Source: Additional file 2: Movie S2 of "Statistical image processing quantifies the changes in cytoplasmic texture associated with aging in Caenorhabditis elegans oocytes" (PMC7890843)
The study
The authors use Nomarski differential interference contrast (DIC) microscopy and image analysis to study oocytes in Caenorhabditis elegans hermaphrodites at 1, 2 and 3 days of adulthood. In these animals, mature oocytes move into the spermatheca, where stored sperm fertilize them; the embryos are then pushed into the uterus and laid through the vulva.

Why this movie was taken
It is one of three films, one per adult age, made to look at fertilization in the living worm. This one shows a 2-day-old adult (the strain given in the methods is wild-type Bristol N2), filmed about 24 h after the start of fertilization. Single panel, greyscale DIC, no stain or fluorescent marker; contrast comes from optical phase gradients, with a shadow-cast look. In such images an oocyte nucleus appears as a smooth round region within rougher cytoplasm. 40×/0.75 objective, one frame every 60 s, clock printed in minutes (0 to 400 min). Captured at 0.16 µm per pixel, but the file may have been resized; no scale bar.

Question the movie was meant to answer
What happens to the oocytes and embryos inside an adult of this age during the recording?

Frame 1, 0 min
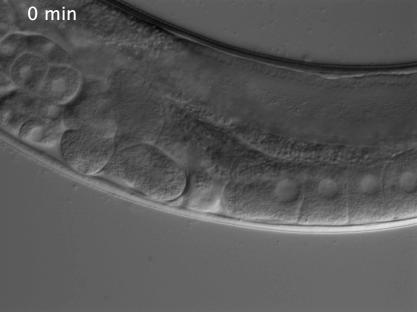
This is one arm of the hermaphrodite gonad working as an assembly line. Oocytes grow in single file toward the spermatheca, arrested in meiotic prophase I. From other work, major sperm protein released by stored sperm triggers maturation of the oocyte nearest the spermatheca: its nuclear envelope breaks down, sheath cells contract, and it is ovulated into the spermatheca and fertilized. The embryo then passes into the uterus. In healthy adults each arm repeats this roughly every 20 min [PMC6473838], so the film tests whether a day-2 animal keeps up that rhythm while its uterus clears embryos.

The line is loaded at the start. At least four oocytes lie in a row along the ventral side, separated by thin membranes, and each still has a smooth, round nucleus, so none has yet undergone envelope breakdown. The most proximal oocyte is the longest, and its large nucleus sits toward its distal end, a position that usually precedes maturation. The pale, folded tissue beside it is probably the spermatheca, apparently without an oocyte inside. Beyond it lie two rounded, undivided embryos with granular cytoplasm and no clear nuclei. They could be newly fertilized, or further on with their nuclei dissolved for the first mitosis; one frame cannot tell. Farther along the uterus, embryos already contain several nucleated blastomeres, evidence that ovulation was under way before filming.

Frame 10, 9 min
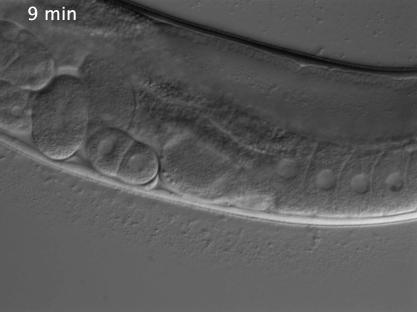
The lead oocyte completes maturation and is ovulated, confirming that this day-2 gonad still has a working sperm-to-oocyte signal. Its nuclear outline blurs by 4 min and is nearly gone at 6 min, as expected for nuclear envelope breakdown, while the cell rounds up, probably through cortical rearrangement. It then moves quickly: by 8 min it lies within the spermatheca, whose pale walls have stretched around it. From other work, sheath-cell contractions pull the dilating distal spermatheca over the oocyte, and sperm enter there; fertilization itself is not resolved here. The next oocyte takes the lead position with its nucleus intact, so maturation has proceeded one cell at a time.

In the uterus, the embryo nearest the spermatheca undergoes first cleavage. A furrow pinches it by 2 min, and two nucleated blastomeres are clear by 9 min, so at the start it was in mitosis. The larger undivided embryo shows a pale, round nucleus at 4-6 min, probably its joined pronuclei, which fades by 8-9 min as if it too were entering its first mitosis.

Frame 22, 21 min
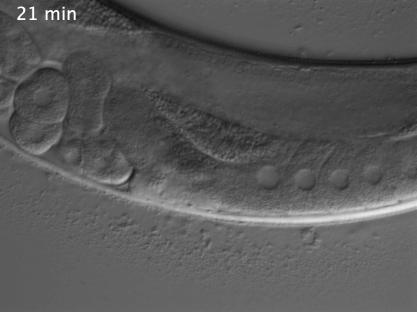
The spermatheca releases the newly ovulated cell into the uterus, freeing the arm to prepare the next. The cell still fills the stretched chamber at 11 min and is slipping out at 12; by 13 min the walls have collapsed into pale folds and a smooth oval cell lies just beyond, indenting its neighbour. That is roughly 4-5 min inside. In other work, actomyosin contraction of the spermathecal wall and opening of the uterine valve drive this exit. It is presumably a zygote, though its pronuclei are not resolved.

The larger embryo in the uterus, whose nucleus faded a few minutes earlier, now cleaves: a furrow appears near 13 min, leaving unequal blastomeres, probably AB and P1. The embryo that cleaved first changes outline and gains partitions from 14-17 min, about 12-15 min after its first cleavage, so these are probably its second divisions, though crowding and focus blur the cell count.

The lead oocyte's nucleus remains intact 13 min after ovulation, so the next maturation has not begun.

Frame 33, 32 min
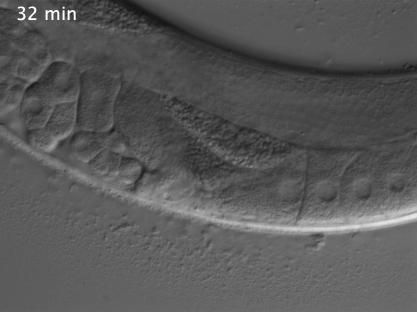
The next oocyte begins maturing, so the day-2 gonad is repeating its cycle. The lead oocyte's nucleus stays distinct to about 31 min, then softens and loses contrast at 32 min. Its neighbours' nuclei remain defined, so this is probably the start of nuclear envelope breakdown rather than a focus change. Breakdown of the previous oocyte began near 4 min, giving an interval of about 28 min, longer than the roughly 20 min known from healthy adults. The cell has not yet been ovulated.

In the uterus, the putative AB/P1 embryo divides again. Its blastomeres change shape around 25-26 min, and new partitions produce an apparent four-cell embryo by 28-32 min, with nuclei re-formed in at least two cells. That is 12-13 min after first cleavage, the rapid cycle expected of an embryo relying on maternal supplies. The embryo that cleaved earlier gains another set of partitions at 25-28 min, a similar time after its second divisions, so this is probably its third round. The recently released cell shows no cleavage furrow, consistent with a zygote finishing meiosis or assembling pronuclei.

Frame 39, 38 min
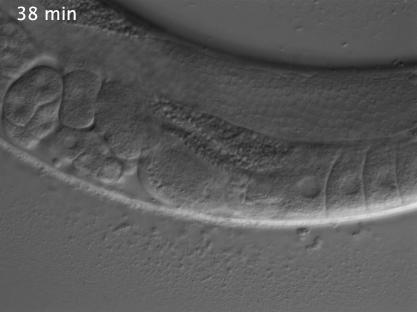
The lead oocyte completes its second observed cycle, confirming that the fading nucleus at 32 min was envelope breakdown. Its nuclear outline is lost by 33 min, and the cell becomes compact and rounded by 35 min. It then elongates at 36 min as it passes toward the uterus, probably as sheath contractions draw the dilated distal spermatheca over it. By 37-38 min, it fills the spermathecal region beside the embryos, with pale, puckered tissue behind it, probably the distal neck closing. Sperm entry is not resolved, and I see no release into the uterus yet. Entry follows the previous one by about 28 min, so the rhythm is steady but slightly slow.

The next oocyte moves up with a sharp, intact nucleus, as expected if its meiotic arrest is still holding.

In the uterus, nuclei in the putative four-cell embryo become indistinct by 37-38 min, perhaps as some blastomeres enter mitosis, though focus could contribute. The previously ovulated cell still shows no clear furrow.

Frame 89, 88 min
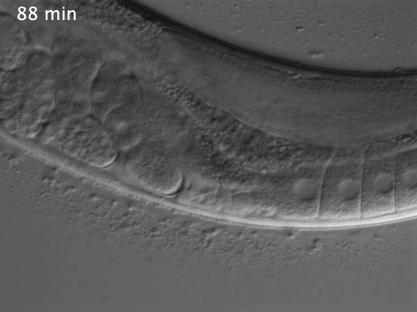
The gonad releases one oocyte and ovulates a third. The oocyte that entered the spermatheca near 37 min slips out by 41-42 min, and the chamber is again folded and pale. The next lead oocyte keeps a discernible nucleus to about 69 min; it is lost by 71-72 min as the cell rounds up. The oocyte enters the spermatheca near 74 min and leaves at 78-79 min. This cycle took about 37 min against about 29 before, while transit stayed near 4-5 min, so the extra time was spent waiting to mature. Weaker sperm signalling or the imaging conditions could explain it; one interval can't tell. The sharp oocyte nuclei at 88 min reflect refocusing and show arrest still holding in the waiting row.

In the uterus, the rectangular embryo already present before filming cleaves at about 41-44 min. Its neighbour, the first zygote ovulated in view, stays undivided until a partition splits it at 77-78 min, about 70 min after it entered the spermatheca. The putative four-cell embryo subdivides into more, smaller blastomeres by 71-80 min, without obvious overall growth. After the refocusing, a granular undivided cell lies ventrally beside the folded spermatheca; it came into view with the new plane, so it need not be the one just ovulated. I see no egg-laying in this view.

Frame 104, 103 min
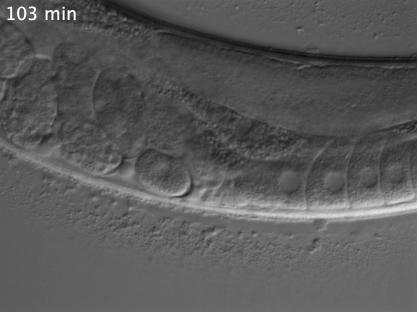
The ovulation line is waiting: the lead oocyte keeps a round, distinct nucleus through 103 min, so meiotic arrest still holds. The previous envelope breakdown came near 71 min, so this wait has lasted about 32 min, already past the first interval but still within the second, and it does not yet show further slowing. The membranes between oocytes change curvature, probably from sheath contractions or crowding, but no cell enters the folded spermatheca. The third oocyte's nucleus shows a dark inner spot at 93 and 100 min, probably a nucleolus; in other work, nucleoli disappear as oocytes approach maturation.

In the uterus, the granular ventral cell beside the spermatheca stands out as a sharply bounded oval by 96 min. From 98 min its granules look arranged radially around a central patch, as around asters, so it is probably a zygote at or near its first mitosis. That fits the second zygote, ovulated near 37 min, better than the one ovulated near 74. In the adjacent two-cell embryo, nuclei visible through 96-98 min become indistinct by 100-103 min, possibly through mitotic entry; I see no new furrow.

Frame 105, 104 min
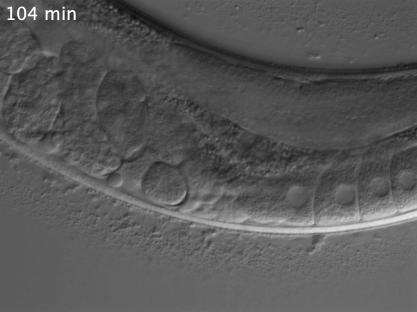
The ovulation line does not advance, but the young ventral zygote beside the spermatheca is probably beginning its first cleavage. It was an oval with a radial centre; at 104 min it is a rounder cell, with a fainter granular compartment beside it on the side toward the older embryo. Pinching into two blastomeres would produce this. The whole body also shifts in this minute, so tilt could contribute, and a complete partition is not yet clear. The neighbouring embryo's outline is more complete, probably because of the shift, and its nuclei remain indistinct.

Oocytes, uterus and body wall move together, so a body movement or a stage shift is more likely than transport along the gonad. The lead oocyte keeps a round, distinct nucleus on the same side of its cell, and the next two also remain intact. Meiotic arrest is therefore still holding, about 33 min after the previous envelope breakdown. The spermatheca remains folded, with no oocyte inside.

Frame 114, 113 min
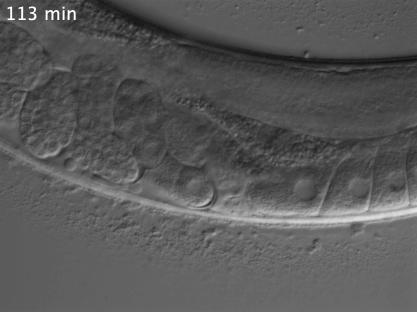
The gonad keeps waiting while the uterine embryos advance. The lead oocyte's nucleus stays round and sharply bounded through 113 min, so about 42 min have passed since the last envelope breakdown, half as long again as the early 28 min cycle. Its boundary with the second oocyte bows and slants, probably from sheath contractions or crowding, but the oocyte neither rounds up nor enters the folded spermatheca. Weaker sperm signalling and stress from prolonged mounting both remain possible.

In the uterus, the young ventral zygote completes first cleavage. By 107 min a sharp boundary separates a rounded blastomere, toward the spermatheca, from a second granular cell, and a nucleus re-forms in the rounded one from 109 to 113 min. If this is the zygote ovulated near 37 min, it took just under 70 min, close to the 70 min of the first zygote.

The neighbouring embryo shows a distinct nucleus again by 108 min and clearer cell boundaries by 112-113 min. This supports its suggested mitosis around 100-103 min, probably from two cells to four, although focus changed too.

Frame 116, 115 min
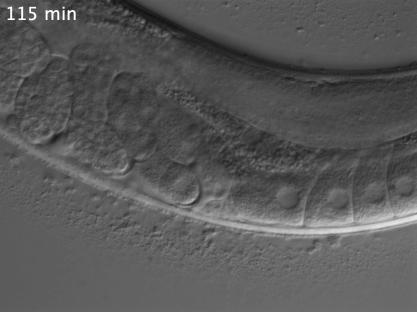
The ovulation line is still waiting. Over these two minutes the worm's body slides and bends slightly, carrying gonad, uterus and body wall together, so the oocytes' displacement is not progress toward the spermatheca. The lead oocyte keeps a sharply bounded nucleus and does not round up, and the spermatheca stays folded and empty, so meiotic arrest has now held for about 44 min since the last envelope breakdown. The boundaries between oocytes flex as the body bends, which suggests that some of the earlier bowing was also passive.

The movement brings a fourth oocyte into view with its nucleus intact, so supply is not what limits the rate. The third oocyte's dark nucleolar spot fades by 115 min, more likely because the optical plane changed than because the nucleolus dissolved.

In the uterus, the ventral two-cell embryo's visible nucleus is paler but still present at 114-115 min, so that blastomere is probably still in interphase; the boundary between its cells is less distinct as the body tilts. The larger dorsal cell beside it remains undivided.

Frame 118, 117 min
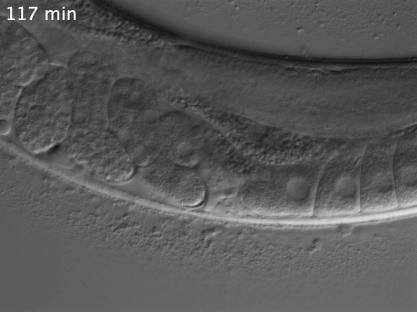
The ovulation line stays on hold, with no maturation step over these two minutes. The lead oocyte keeps a round, well-bounded nucleus near its distal membrane and does not shorten or round up. The spermatheca beside it remains folded and empty, so meiotic arrest has now lasted about 46 min since the previous envelope breakdown. The body keeps sliding and flexing, carrying oocytes, uterus and body wall together. The third oocyte's nucleus fades while the lead's stays clear; because maturation normally begins at the spermathecal end, this is more likely a focal change from the tilt than breakdown out of order.

In the uterus, the ventral two-cell embryo beside the spermatheca loses its distinct nucleus by 117 min, about 12 min after first cleavage. That would suit entry into its second division, though no new furrow confirms it. The undivided dorsal cell next to it shows a clear central patch, probably a pronucleus or joined pronuclei.

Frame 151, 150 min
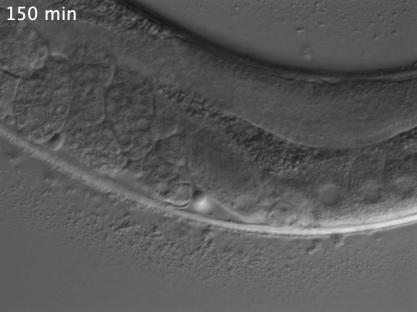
The gonad finally releases its lead oocyte, so the long pause was a delay and not a shutdown. The oocyte's nucleus stays visible to about 145 min, as the cell becomes shorter and rounder, the cortical change that preceded earlier ovulations. By 147 min the oocyte has slipped into the spermatheca, and at 150 min it lies there as a smooth, elongated cell beyond puckered tissue, probably the closed distal neck, pointing toward the uterus. The next oocyte now leads with its nucleus intact. Entry came about 73 min after the last, two and a half times the first interval. Once triggered, entry takes only minutes, so the slow step is the decision to mature, perhaps through weaker sperm signalling or mounting stress.

In the uterus, the ventral embryo divides a second time at 120-126 min, about 15 min after its first cleavage: an oblique boundary appears and a nucleus re-forms in a rounded blastomere. It subdivides again by 137-147 min. The undivided dorsal cell gains a partition at about 145 min, probably its first cleavage; if it is the zygote ovulated near 74 min, that took about 70 min. Older embryos show smaller, more numerous cells without obvious growth.

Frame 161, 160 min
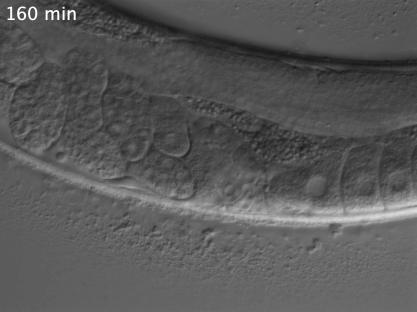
The spermatheca finishes emptying, so the slow part of this cycle was the wait for maturation and not transit. The smooth ovulated cell, still stretched through the passage at 150-151 min, lies rounder against the uterine embryos at 152 min, and puckered pale tissue appears behind it. By 153-155 min the chamber region is folded again. With entry near 147 min, residence was about 4-5 min, much like that of earlier cycles. The new cell, presumably a zygote, is hard to outline after 153 min, and no pronuclei are resolved.

The next oocyte now fills the lead position, extending toward the spermatheca. Its large, sharply bounded nucleus stays near its distal membrane through 160 min, so meiotic arrest is holding.

In the uterus, two rounded, nucleated cells stand out by 160 min, probably interphase blastomeres. A membrane separates them: one belongs to the newly cleaved dorsal embryo, the other to the end of its older neighbour. A fluid space opens ventrally as the cell leaves the spermatheca, and clear round bodies shift along the uterus at 152-157 min. Similar bodies were present before this ovulation, so the newcomer displaces rather than creates them.

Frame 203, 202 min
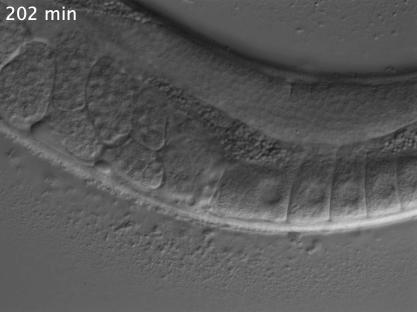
The ovulation line has paused again while embryos in the uterus keep dividing. The lead oocyte keeps a round nucleus near its distal membrane and neither rounds up nor enters the folded spermatheca, so meiotic arrest has probably held for at least 52 min since the last ovulation. With two long waits in a row, the slowing now looks sustained, as falling sperm signal or mounting stress could each explain. Its nuclear edge is softer at 202 min, but so are those of the waiting oocytes, so focus is likelier than envelope breakdown. A sliding body brings more oocytes into view, stacked up behind the lead, so supply still isn't limiting.

In the uterus, the rounded blastomere with one nucleus at 160 min probably divides: a partition and two nuclei appear by 181 min. The neighbouring older embryo fills with smaller cells within a clear oval outline by 195 min, consistent with cleavage without growth. The newest zygote stays too indistinct to judge its first cleavage. I see no egg-laying.

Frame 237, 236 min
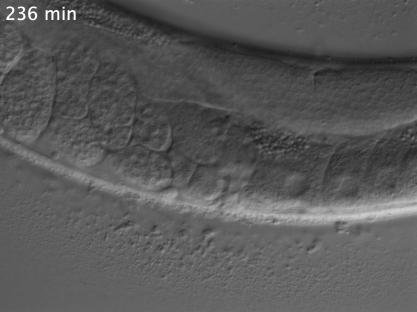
The gonad completes another ovulation after a long wait. The lead oocyte keeps its nucleus to about 217 min, supporting the earlier view that its soft edge at 202 min was focus. At 218 min the oocyte elongates and passes into the spermatheca, with puckered tissue behind it, probably the distal neck closing. Breakdown and entry therefore took only a minute or two. A fluid space opens ahead of it by 221-223 min, and by 224-225 min the cell is out, lying dorsally in the uterus beyond pale folds; no pronuclei are resolved. Entry came about 71 min after the last, while transit again took about 6 min, placing the delay before maturation. The next oocyte leads with its nucleus intact through 236 min.

The previous zygote is pushed ventrally beside the spermatheca as the newcomer arrives, and angular partitions appear there from about 226 min, possibly its first cleavage. The older embryos look finely subdivided, but focus prevents a count. Clear round bodies move along the ventral uterus from before this ovulation, so displacement by a newcomer cannot alone explain them.

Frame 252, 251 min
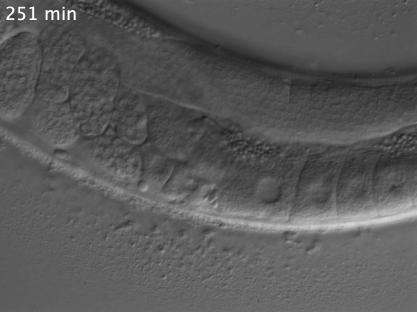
The ovulation line is holding again, with the lead oocyte still in meiotic arrest. Its round nucleus persists throughout and is sharply bounded at 251 min, so its envelope is intact. The cell neither rounds up nor enters the folded spermatheca, which holds no recognizable oocyte. About 33 min have passed since the last oocyte entered, a little beyond the first 29 min interval but far short of the two long waits. Several oocytes wait behind it, and one farther back has a dark spot in its nucleus, probably a nucleolus not yet lost. The bowed boundaries between oocytes straighten by 251 min, but the body shifts then too, so bending or tilt is likelier than a sheath contraction leading to ovulation.

In the uterus, the oldest embryo in view has a clear oval margin, probably its eggshell, around finely divided tissue. Two round, nucleus-like profiles lie side by side in the young ventral embryo next to the spermatheca at 243-250 min, which would suit a two-cell stage. Clear round bodies again shift along the ventral uterus at 241-248 min without an ovulation, so body movement or uterine squeezing could be moving them. The newest zygote, lying dorsally, shows no clear furrow.

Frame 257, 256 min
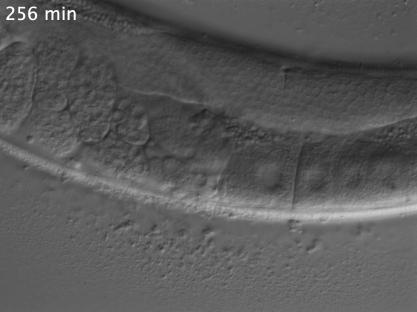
The ovulation line stays on hold, with at least 37 min now passed since the last oocyte entered the spermatheca. The lead oocyte's nucleus remains round and close to its distal membrane, and the cell neither shortens nor moves into the folded spermatheca. The nuclear edge is clear through 255 min and softer at 256 min, but the membranes and nuclei of the oocytes behind it blur at the same moment. Those distal membranes also faded at 253 min and returned by 254 min, so tilt or focus is likelier than the start of envelope breakdown. If it were breakdown, the nucleus should vanish and the cell round up within minutes.

The lead oocyte's proximal edge stands out more sharply at 253 and 256 min, again as the body shifts, so this need not be the cortical rounding that precedes ovulation.

In the uterus, the finely divided embryos keep their outlines, with no new furrow or egg-laying visible. Small round profiles beside the spermatheca could be nuclei of a young embryo or of the spermathecal wall.

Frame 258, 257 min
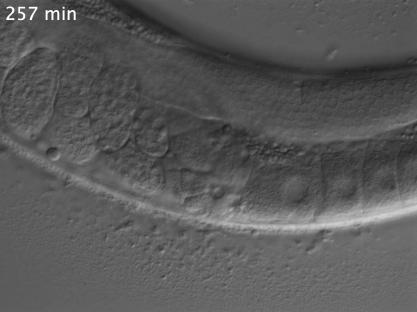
The ovulation line is still waiting, and the lead oocyte remains in meiotic arrest at least 38 min after the last one entered the spermatheca. Its nucleus is still round and is better defined than at 256 min, which supports reading that softer edge as focus and not envelope breakdown. The oocyte keeps its length, and its nucleus stays near the distal membrane, so there is no rounding or advance toward the folded spermatheca. Gonad, uterus and body wall shift together as the worm slides and bends. The boundary behind the lead oocyte changes from straight to slightly bowed and fainter, probably from the same bending or tilt, while the membranes farther back return to view around nucleated oocytes.

In the uterus, the shift exposes the oldest embryo's nearly complete oval margin, probably its eggshell, around finely divided tissue. Angular partitions appear beside the spermatheca, perhaps blastomere borders or folded uterine wall; a one-minute change with this much movement does not establish a division. No embryo is seen being laid.

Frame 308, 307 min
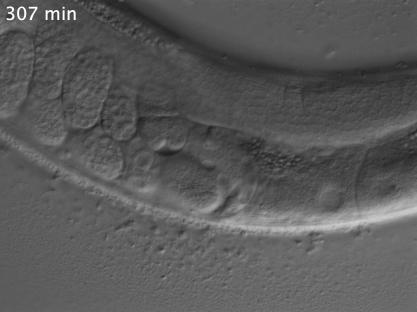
The ovulation line speeds up again, releasing two oocytes. The lead loses its nucleus at 259 min, enters the spermatheca by 260 and emerges at 265-266 min. Its successor keeps a clear nucleus to 290 min, rounds up as the nucleus fades at 291, is in the spermatheca from 292-293, and leaves at 296-298 min as a fluid space opens beneath it. By 299 min the next oocyte leads, still arrested at 307 min. The intervals are about 42 and then 32 min, against about 71-73 before, so the slowing was not sustained: steady sperm depletion or accumulating mounting stress alone fits poorly, and fluctuating signalling is possible.

In the uterus, the dorsal granular cell beside the older embryos at 266-285 min was already outside the spermatheca at 264, so it is the earlier zygote, ovulated near 218. It shows a central nucleus at 283-285 and a partition by 289-291 min, about 71 min after entry, the same delay as the first zygote. The young ventral embryo shows round nuclei at 266-271 min and new partitions by 272-276. A smooth ventral cell, in view from about 297 min beside the puckered spermatheca, is one of the two newcomers, probably the one ovulated near 260. The older embryos stay finely divided within smooth outlines, and I see no egg-laying.

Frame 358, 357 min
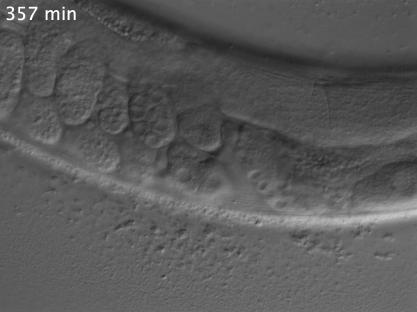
The gonad ovulates twice more, as the uterus's newest zygotes start dividing. The lead oocyte's nucleus fades at 316-317 min; the oocyte enters the spermatheca at 318 and leaves at 322-323 min, becoming the large granular cell without a clear nucleus that lies dorsally beside the folded spermatheca from 324 min. The next lead keeps a nucleus to about 344 min, enters the spermatheca at 348-349, and is out by 354 min, when fluid fills the space it left. By 357 min another oocyte leads with its nucleus intact. The intervals are about 26 and 30 min, near the early pace, so fluctuating signalling fits better than progressive decline.

The ventral cell seen at 307 min rounds up, shows round nuclei at about 337-343 min, gains partitions by 344-351 and is clearly multicellular by 357 min. Which of the two previous ovulations it came from is not settled, so its timing is uncertain. The dorsal embryo that first cleaved near 290 min gains further partitions at 312 and 324 min and holds several nuclei by 357 min. I see no egg-laying.

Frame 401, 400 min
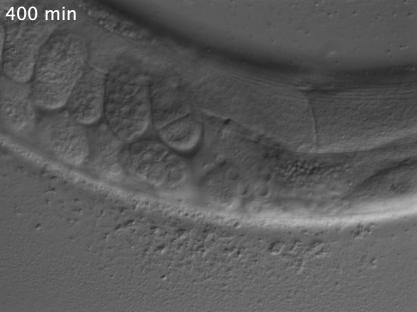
The gonad completes another ovulation, so the recovered rhythm lasts to the end of the film. The lead oocyte's nucleus is still visible at 384 min and is lost at 385-386, probably through envelope breakdown. The oocyte enters the spermatheca at 387-388 min, fills it to 391, emerges at 392, and the chamber is folded again by 394-395 min. The interval since the last entry is about 39 min, with transit again near 5 min.

Granules on the dorsal side of the spermatheca are pushed aside as the oocyte passes and then return. They belong to a coarse granular strip between this arm and the smooth dorsal tissue that has been present all along and is displaced the same way at earlier ovulations, so they are more likely gut granules moved passively than stored sperm. They say nothing about how many sperm remain.

In the uterus, the dorsal zygote ovulated near 318 min shows a large central nucleus at 376-380 min and two cells by 385-386 min, its first cleavage, about 67 min after entry. The ventral embryo gains further partitions by 386 min, and the dorsal embryo beyond subdivides into smaller cells without growing. I see no egg-laying, so within this view embryos accumulate.

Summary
In the gonad arm, arrested oocytes wait in a row. The one nearest the spermatheca matures, is drawn in, and passes to the uterus, where it cleaves as an embryo. From other work, sperm-derived signals trigger maturation and sheath contractions drive ovulation.

Ten oocytes entered the spermatheca, at about 8, 37, 74, 147, 218, 260, 292, 318, 348 and 388 min. Intervals lengthened from about 29 and 37 min to 73 and 71, then shortened to 42, 32, 26, 30 and 39-40. During the waits the lead nucleus stayed intact; once it faded, the oocyte left within minutes, and each crossed the spermatheca in roughly 4-6 min whatever the interval. Control therefore lies mainly at the decision to mature.

In the uterus, embryos cleaved without obvious growth. Three that were there before filming first cleaved at about 2, 13 and 41-44 min. The zygote ovulated at 8 min split at 77-78 min, and one ovulated at 318 split at 385-386; those probably ovulated at 37, 74 and 218 min split near 105, 145 and 290. First cleavage thus came about 67-71 min after ovulation, early and late in the film, even while ovulation slowed and recovered.

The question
The movie answers partly. This day-2 adult still ovulates: ten oocytes left the row in 400 min, on average one per 42 min, with a pause and then recovery, slower than the roughly 20 min known from healthy adults [PMC6473838]. The clearest sequences are 4-13, 33-42, 69-79, 144-153, 216-225, 290-298 and 384-394 min; 117 and 251 min show the waiting state. Cleavage of zygotes ovulated in view (78 and 386 min most securely) indirectly supports fertilization and shows that products develop.

Sperm entry and meiosis are not resolved, so fertilization is inferred. Laying was not seen, and the vulva is not recognizable here, so egg-laying remains unanswered. One worm cannot establish an age effect.

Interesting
1. Maturation paused for about 70 min twice and recovered, although nucleated oocytes stayed available and spermathecal transit did not slow. Fluctuating sperm or sheath signalling, or mounting without food, could explain this. I am sure of the pauses, not of the cause. Test: repeat in unmounted or fed worms, with labelled sperm and staining for active MAPK in oocytes.

2. Zygotes took a steady 67-71 min from ovulation to first cleavage, so embryonic timing did not follow the ovulation pauses. A general chilling or poisoning of the worm should have slowed both, which points to a cause specific to oocyte maturation. Confidence is moderate, because some zygotes were matched by position and order. Test: film at known temperature with labelled chromatin to follow each zygote.

3. Dividing embryos crowd the view by 400 min, suggesting retention. Inhibited egg-laying is plausible: in other work, worms starved from the last larval stage produce embryos slowly and stop laying [PMC3229504], but laying outside the view is possible; confidence is low to moderate. Test: film the vulva, add serotonin, and count embryos before and after release.

4. Granules near the spermatheca move with each ovulation, but they belong to a strip present from 0 min between the arm and the dorsal tissue and are probably gut granules. The movie therefore does not report how many sperm remain. Test: image sperm chromatin and gut-granule autofluorescence together.

